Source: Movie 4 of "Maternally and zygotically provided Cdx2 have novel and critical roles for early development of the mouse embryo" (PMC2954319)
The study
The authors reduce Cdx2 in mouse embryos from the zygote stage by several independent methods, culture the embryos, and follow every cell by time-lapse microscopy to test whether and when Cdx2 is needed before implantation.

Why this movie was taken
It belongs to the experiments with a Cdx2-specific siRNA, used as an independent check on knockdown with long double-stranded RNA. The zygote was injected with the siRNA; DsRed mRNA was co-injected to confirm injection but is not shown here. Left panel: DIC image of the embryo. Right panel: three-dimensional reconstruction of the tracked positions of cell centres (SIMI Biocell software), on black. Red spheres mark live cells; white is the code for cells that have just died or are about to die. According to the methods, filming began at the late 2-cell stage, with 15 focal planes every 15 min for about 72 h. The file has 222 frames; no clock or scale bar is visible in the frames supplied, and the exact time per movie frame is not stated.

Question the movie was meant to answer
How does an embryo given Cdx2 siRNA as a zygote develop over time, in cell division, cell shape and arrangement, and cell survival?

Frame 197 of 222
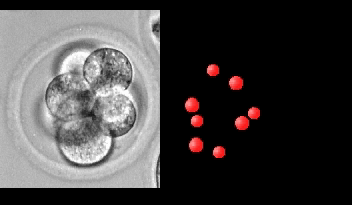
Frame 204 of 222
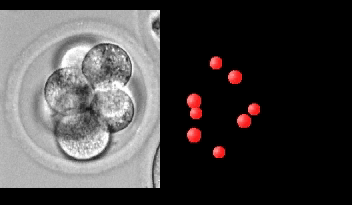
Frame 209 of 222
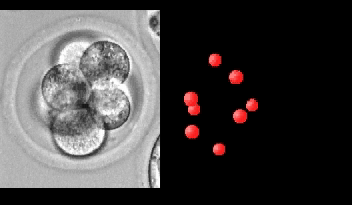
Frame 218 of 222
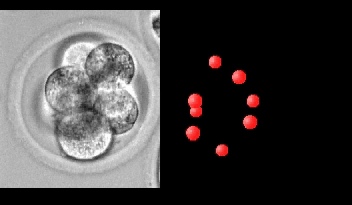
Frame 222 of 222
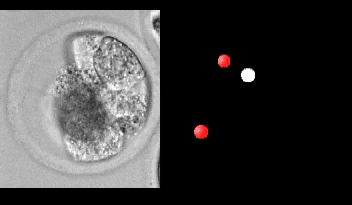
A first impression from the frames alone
Near-synchronous collapse of long-lived, arrested blastomeres. Eight smooth, round cells are still present and coded live at frame 218. Four frames later (about 1 h at the planned but unconfirmed 15-min interval) most are coarse granular masses, after clear blebs that began beside the lower cell. The whole mass has also shifted toward one side of the zona, leaving a wide empty space opposite. Cells failing independently would be expected to die spread over hours, so a common trigger is likely: shared energy or ion failure, a dying cell affecting its neighbours, or an acute change in the dish. The background predicts death at most, not death this coordinated after so long a stable arrest.

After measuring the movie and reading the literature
Arrested eight-cell mouse embryo falls apart abruptly
One mouse embryo stuck at eight cells for about half the film breaks down at its very end: a clear bubble appears beside one cell, others follow, and in the last frame all six cell regions that could be measured have changed at once, although the authors' own coding marks only five of the eight cells as dead or dying.

What cannot be settled comes first. The tests that would show why this embryo collapsed (a viability dye, full focal stacks, dish-mates in view, ablation of one cell) cannot be run on this file, and the one cross-movie test of an outside trigger failed when made strict. Cause is therefore open.

What is seen is this. The embryo reaches eight cells at about frame 103 and stays there, uncompacted, for about 118 frames. At 217 there are no blebs. A notch appears beside the lower cell at 218, a clear bubble at 219, a bulge on the right at 220, another on the left at 221. Between 221 and 222, 6 of 6 measured cell regions change more than in any earlier step of the arrest, even after allowing for movement and rotation (0.47-0.77 against minima of 0.63-0.90). Mitosis changes cells as much, so this measures abruptness; that the cells are dead is judged from their coarse look. The fragment at upper right is unchanged (0.98), while the zona dips slightly. A skipped interval cannot be ruled out.

'All cells' is too strong. Eight were tracked, six measured, and the authors coded five as dead or dying; two are still red when the film stops and one vanishes uncoded. Nor is onset synchronous: it spreads over three to four frames, about an hour if frames are 15 min apart, which Movie 1 and Fig. 2D make plausible.

It does not repeat. None of five other movies shows it; the other siRNA embryo dies piecemeal, and the rescued embryo has no coded deaths.

The likeliest reading is an exhausted, long-arrested embryo whose sister cells share one failing state. A nudge is possible: one to two frames before the first notch the embryo shifts as a cavitated neighbour withdraws from view. But counting each burst of deaths once, image shifts precede 4 of 10 bursts against 1.6 expected, and 3 of 9 without this movie (p=0.19). Spread from the first cell is untested.

The source paper already reports that in some depleted embryos all cells died, tabulates an 8-cell embryo with no survivors, and shows death after 54 hours of arrest; its siRNA legend mentions arrest with cell death. The nearest genetic test, a Cdx2 knockout, shows death from the morula stage, so blaming this 8-cell collapse on Cdx2 loss is uncertain. What remains new is a timing detail in one embryo.

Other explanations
(a) Outside event (mechanical or dish) on a fragile embryo, about 20%. For: the embryo shifts and the lower-right neighbour's cavity edge leaves view at 216-217, 1-2 frames before the first notch. Against: the cross-movie test does not hold up. A first, loose version looked positive (12 of 24 onsets within 6 frames of a shift above 3 px, 4.6 expected), but counting each burst once and requiring the shift to come first gives 4 of 10 against 1.63 (p=0.053), and 3 of 9 against 1.57 (p=0.19) without Movie 4; other thresholds p=0.07-0.20. Upper-right neighbour unchanged (0.98), lower-right outline smooth at 222, so no dish-wide lysis is visible, but only slivers are in frame. Spontaneous cavity collapse is common (established knowledge).
(b) Spread from the first blebbing cell, about 12%. For: one bleb at 218-219, others at 220-221, six regions changed by 222. Against: later blebs are on other sides, no clear wave. Untested: needs ablation of one cell.
(c) Independent deaths that coincide, about 8%. For: only 5 of 8 coded white, onset staggered. Against: 6 of 6 regions change in one interval after a long stable period.
(d) Artefact, mainly skipped frames between 221 and 222 or partial focus change, about 5%. Against: neighbour 0.98. For: zona values dip slightly. A skipped interval would stretch the last step and weaken the synchrony.

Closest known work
Nearest opened paper: the source itself, PMC2954319 (passages). Same: 8-cell arrest, death after long arrest, whole-embryo death as counts. Left as new: only the timing and order in this one embryo (staggered blebs, then one-interval change). PMC4319684 (opened, passages): Cdx2 maternal-zygotic knockout, filmed every 15 min, SYTOX; death from the morula stage, 4.1 dead cells per embryo, 69% of 32 arrest at morula. Later stage, no synchronous collapse described in passages read; it leaves open that this 8-cell arrest reflects siRNA or injection toxicity. PMC2980489 (opened, passages): Sox2 siRNA arrest at morula or 4-8 cells; no timing between cells. Not opened, abstracts only: PMC3143152 (Wdr74 knockdown, Trp53-dependent apoptosis), PMC4496347 (bystander death via gap junctions in cancer cells). Seven searches found no direct description, but cover only titles and abstracts.

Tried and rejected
Link between image shifts and deaths across movies: positive in a loose post hoc test, not significant in a stricter one; dropped. Patch correlation as a sign of death: mitosis gives equally low values, so used only as a sign of abrupt change. Narrow-search values overstated the drop and are replaced by a check. Zona registration with an annular mask failed (69 px at 222). High-frequency texture did not separate 221 from 222 (15.6, 14.9), so granularity remains a judgement by eye. Shared dish clock between Movies 4 and 6: best r=0.28 over many lags, not evidence. Splice, duplicate and brightness artefacts: not found.

